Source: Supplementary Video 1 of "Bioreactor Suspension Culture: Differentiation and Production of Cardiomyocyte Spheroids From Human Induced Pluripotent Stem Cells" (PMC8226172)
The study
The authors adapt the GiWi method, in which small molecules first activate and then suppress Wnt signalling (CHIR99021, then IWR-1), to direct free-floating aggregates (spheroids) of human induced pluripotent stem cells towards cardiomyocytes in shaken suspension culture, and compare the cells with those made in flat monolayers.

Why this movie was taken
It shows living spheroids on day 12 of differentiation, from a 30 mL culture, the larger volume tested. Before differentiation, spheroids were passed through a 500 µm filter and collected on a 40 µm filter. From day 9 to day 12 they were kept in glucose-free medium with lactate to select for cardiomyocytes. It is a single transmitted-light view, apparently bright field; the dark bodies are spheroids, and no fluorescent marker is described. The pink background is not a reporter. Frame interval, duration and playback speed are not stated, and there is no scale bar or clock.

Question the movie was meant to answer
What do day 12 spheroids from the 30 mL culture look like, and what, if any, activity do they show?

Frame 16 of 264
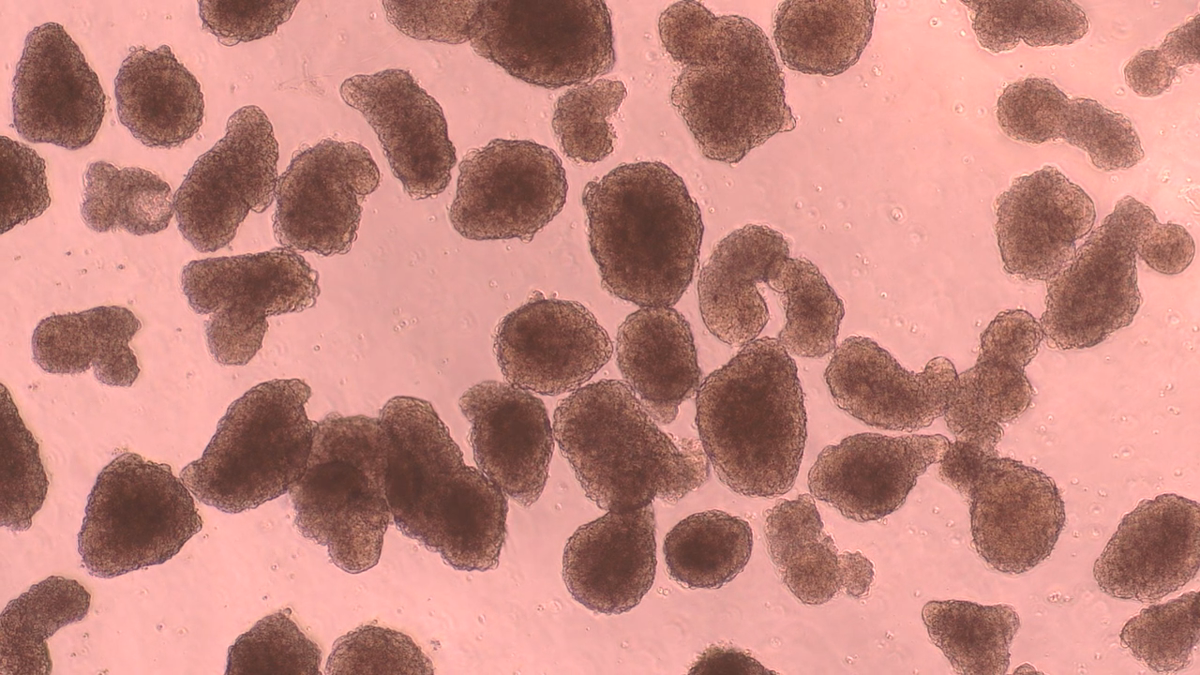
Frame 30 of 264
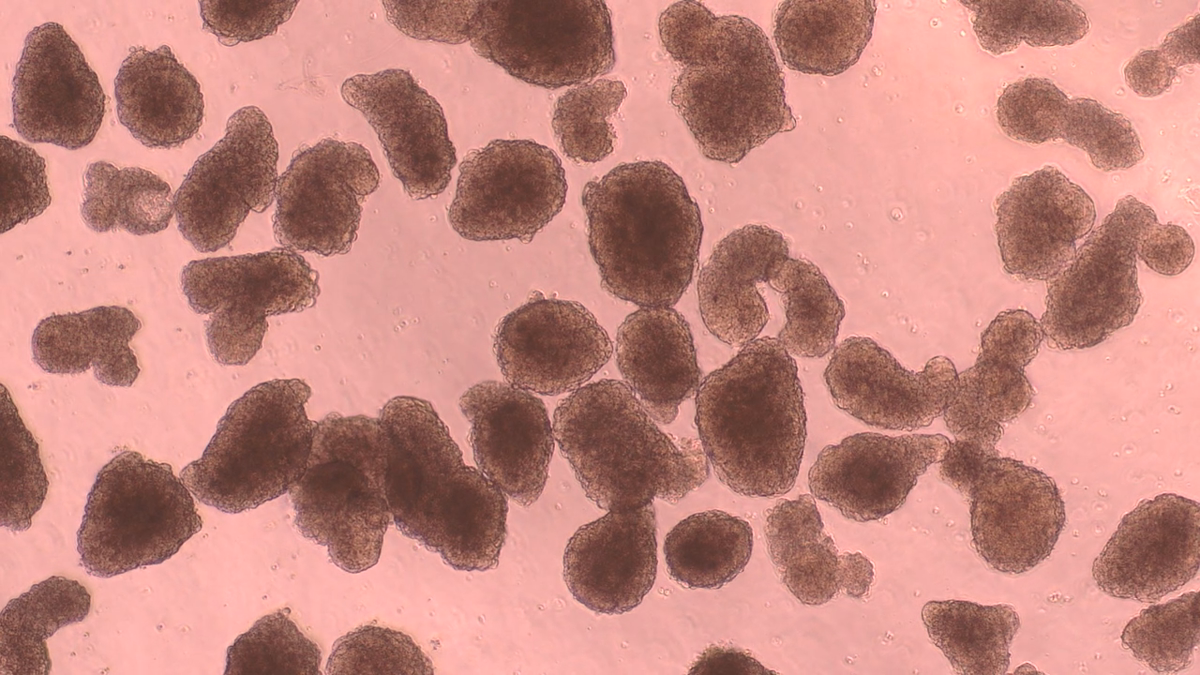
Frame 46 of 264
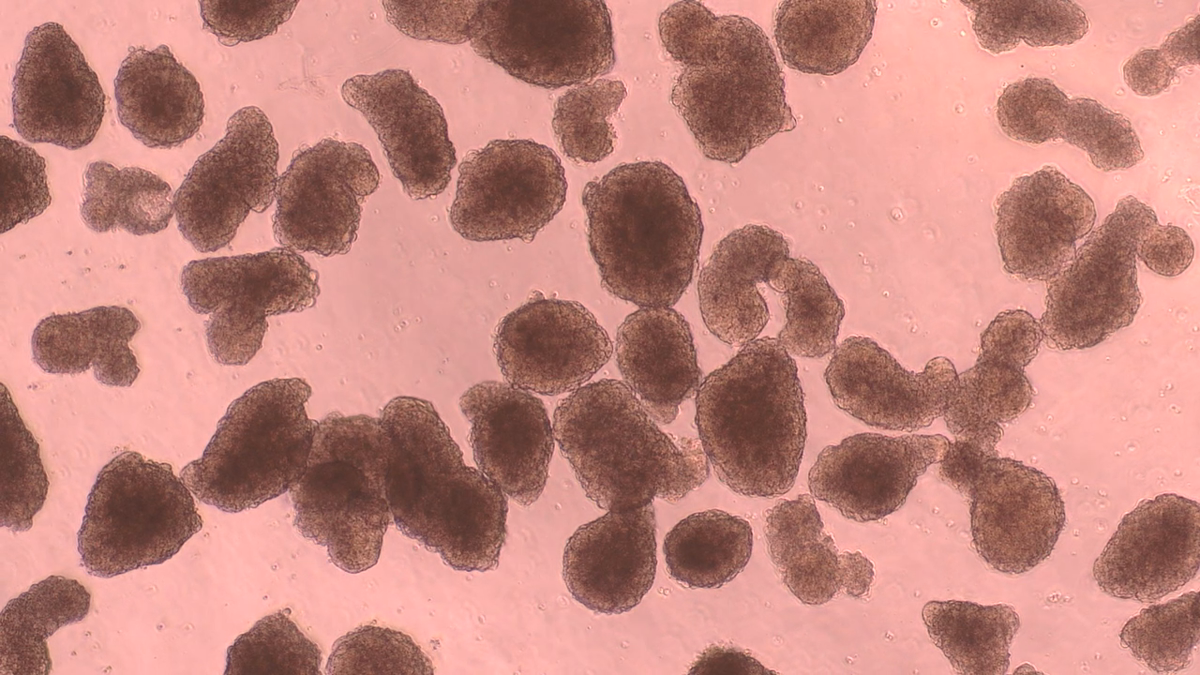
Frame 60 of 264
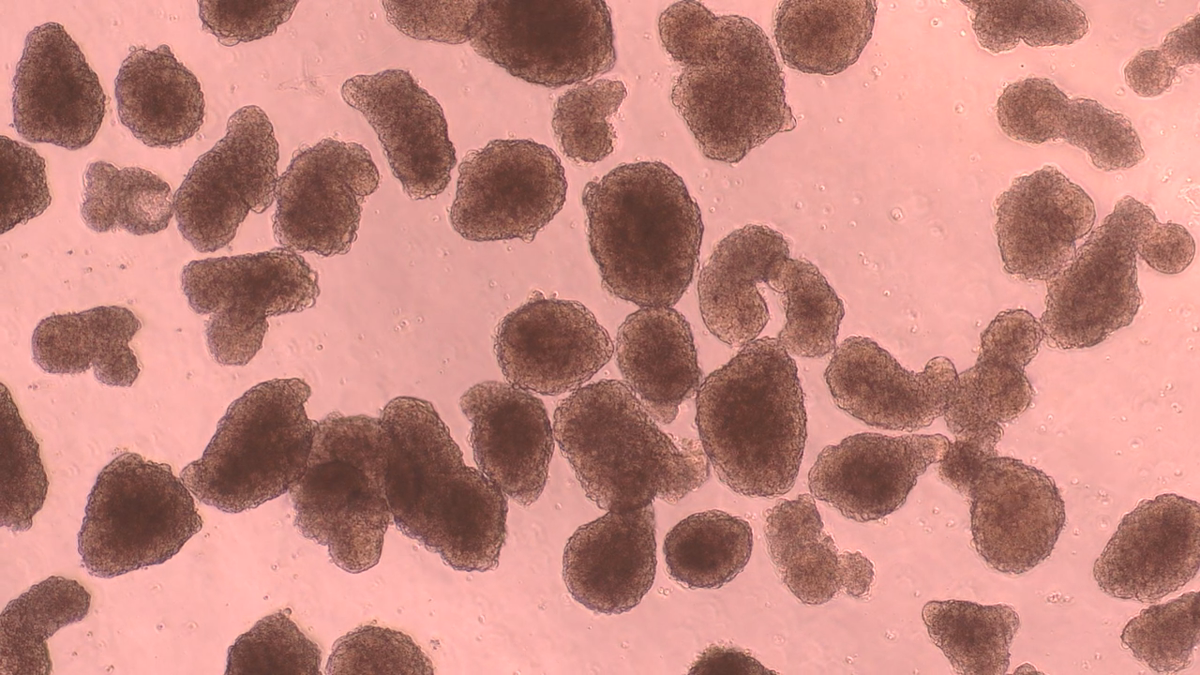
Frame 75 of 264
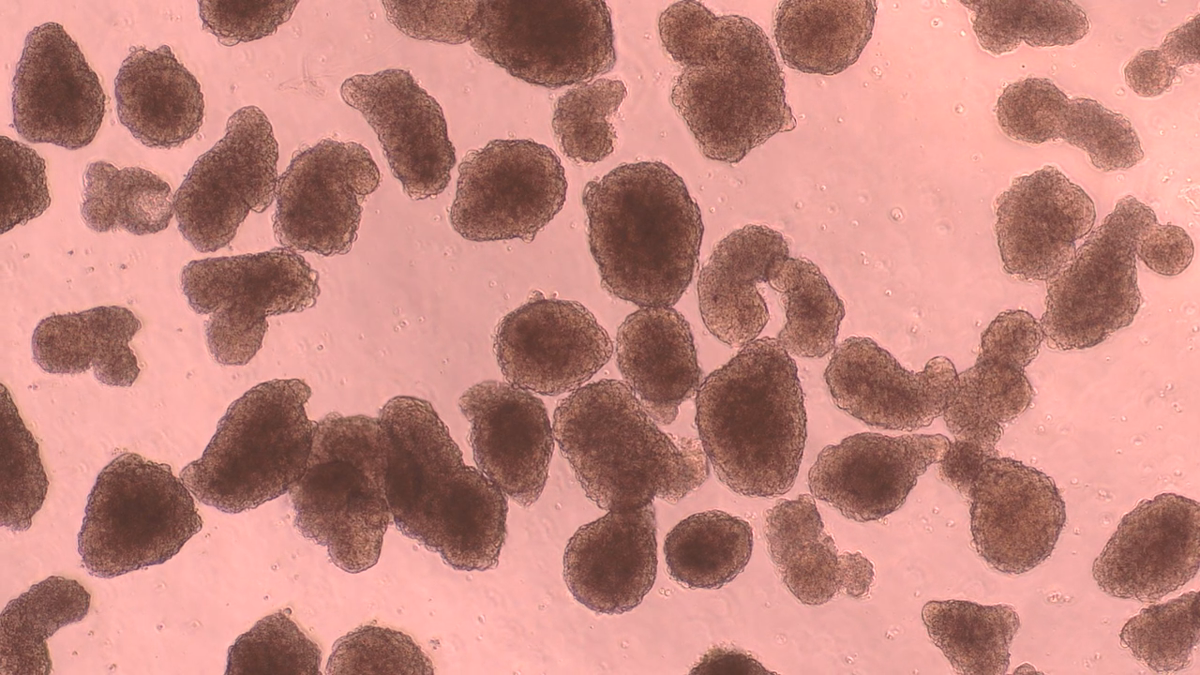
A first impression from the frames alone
The lag across one join grows and then appears to level off, which may mean weak coupling and not full independence. Onsets recorded in the notes put the bud about 4, 7, 7, 10, 12 and 12 frames behind the upper lobe over six cycles (starting near 16, 57, 99, 141, 183, 226 and 20, 64, 106, 151, 195, 238). Two free pacemakers of about 42 and 44 frames should drift apart at a steady rate. Here the last two lags are equal. Alternatives to free drift are weak electrotonic or stretch coupling pulling the bud towards a preferred phase, or a slow conduction path whose delay lengthens beat by beat and then stabilises. The notes called this two rhythms; the plateau leaves that open. Onset error of a frame or two and only six cycles make it tentative. It is also notable that the functional boundary lies inside an outwardly continuous body, while the tapered spheroid across another contact shares the upper lobe's beat every time.

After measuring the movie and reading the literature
Joined heart spheroids drift apart; no proven levelling-off
In one chain of joined lab-grown heart tissue, two lobes beat at slightly different rates and the delay between them grows over all six beats filmed; the apparent levelling-off is not supported once onsets are timed finely, although weak coupling cannot be ruled out.

Two limits first. The movie covers one join for six beats, only a quarter of a cycle of relative phase, and nothing electrical was recorded. Neither a full slip nor conduction across the join can be tested.

What is seen is a chain that looks continuous but does not beat as one. After allowing for 16 near-repeated frames of 264, the tapered spheroid and upper lobe share a 41.8-frame rhythm; the pale bud and left lobe share one of about 43.8 frames. The far end of the left lobe matches the bud to within 0.4 frame in 6 of 6 beats, so the second rhythm is not the bud being dragged.

The levelling-off is not supported. The median lag over 400 resamplings is 2.6, 4.7, 6.1, 9.3, 11.1 and 12.2 frames, growing in 5 of 5 steps, with a last step of +1.1 (0.4 to 2.0). A straight line of 2.0 frames per beat fits to 0.53 frame. Curvature is not significant in 4 of 4 half-rise comparisons; that test would catch gradual saturation in 84-96% of simulated runs but a sudden flat last step in only 8-10%. Against a sudden plateau the evidence is the size of the last step, which a truly flat step would produce in 1-6% of runs. Whole-frame reading of jittery drift can give equal lags, though at the last pair only in 2-15% of simulations.

Some measurements lean the other way. The last two steps are 0.8-1.2 frames smaller than the first three in all four comparisons, the last step against the tapered spheroid is only 0.6, and the upper lobe's interval lengthens slightly (p=0.04, uncorrected, one of six traces). A remote spheroid near (615,575) shows similar late shrinking against the upper lobe but not against the bud side. This locates the change in the upper-right rhythm without saying why. A second control was discarded because it nearly touches the chain. The coupling estimate is 0.5 +/- 1.0 frame per beat: compatible with none, or with a weak pull that still slips.

The source paper captions the movie as beating spheroids. The text passages read, all five figures and the supplement give no beat timing. Drifting independent rhythms in separate human cardiac spheroids are known (PMC8313529), as is synchrony after contact (PMC8178324). What remains is one example of joined lobes out of step, cause untested. A recording of at least 22 beats, one full slip at the present drift (43.8/2.0; inference), would decide.

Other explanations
1) Weak electrotonic or stretch coupling, including a pull of the late B on A. For: late steps smaller by 0.8-1.2 frames in 4 of 4 pairs; the upper lobe's lengthening. Against: fitted K indistinguishable from 0; B shows no change; curvature not significant. About 20%.
2) One driver with a conduction delay that grows and then stabilises. For: order A then B in 6 of 6 beats. Against: B keeps its own 43-45 frame interval and the lag grows in 5 of 5 steps. About 5%.
3) Whole-frame reading and repeated frames as the source of the equal pair. For: 16 repeats; a linear drift read to whole frames gives a zero step somewhere in 12% (0.5-frame jitter) to 60% (1-frame jitter) of runs. Against: at the last pair specifically it is 2-15%, so this is possible rather than proven. Cannot make the ten-frame growth. Likely source of the reported equality.
4) Passive dragging taken for beating. For: the bud makes a small step at A onsets. Against: the far end of the left lobe has the bud's half-rise onsets to within 0.4 frame in 6 of 6 beats. Rejected.

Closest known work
Nearest: PMC8313529 (passages opened): two human iPSC cardiac spheroids, not in contact, beat at 0.86 and 1.54 Hz with repeated phase overtaking, then synchronise under shared compression. Same: independent rhythms with phase drift. Differs: separate bodies there, visibly joined lobes here. Left as new: only a single unreplicated example of joined lobes not yet in step.
PMC8178324 (passages opened): two hES cardiomyocyte clusters share one longer interval 3 days after contact and regain their own after separation. Differs: not synchronised here.
PMC5929561 (passages opened): cardiac spheroids form a syncytium within 7 h; a fibroblast block causes about 102 ms delay, or conduction block in 9 of 35. Paced; a possible but untested cause here.
PMC3123623 (passages opened): cardiomyocyte networks linked by fibroblasts sometimes lose and regain synchrony; cells on a chip.
PMC13271624 and PMC5684290: seen in search listings only.

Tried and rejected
The body near (735,285) as an unjoined control: rejected after a close view showed its second lobe nearly abutting the left lobe. Quadratic test as evidence against a sudden plateau: rejected, power 8-10%. Ramp onset fits: five regions gave values, then the script failed. Relaxation timing: too noisy, SD 3-6 frames. Strain map at C onsets: ambiguous because A relaxes then. Field-wide periods: some bodies hit harmonics or the search limit. One script failed on syntax.

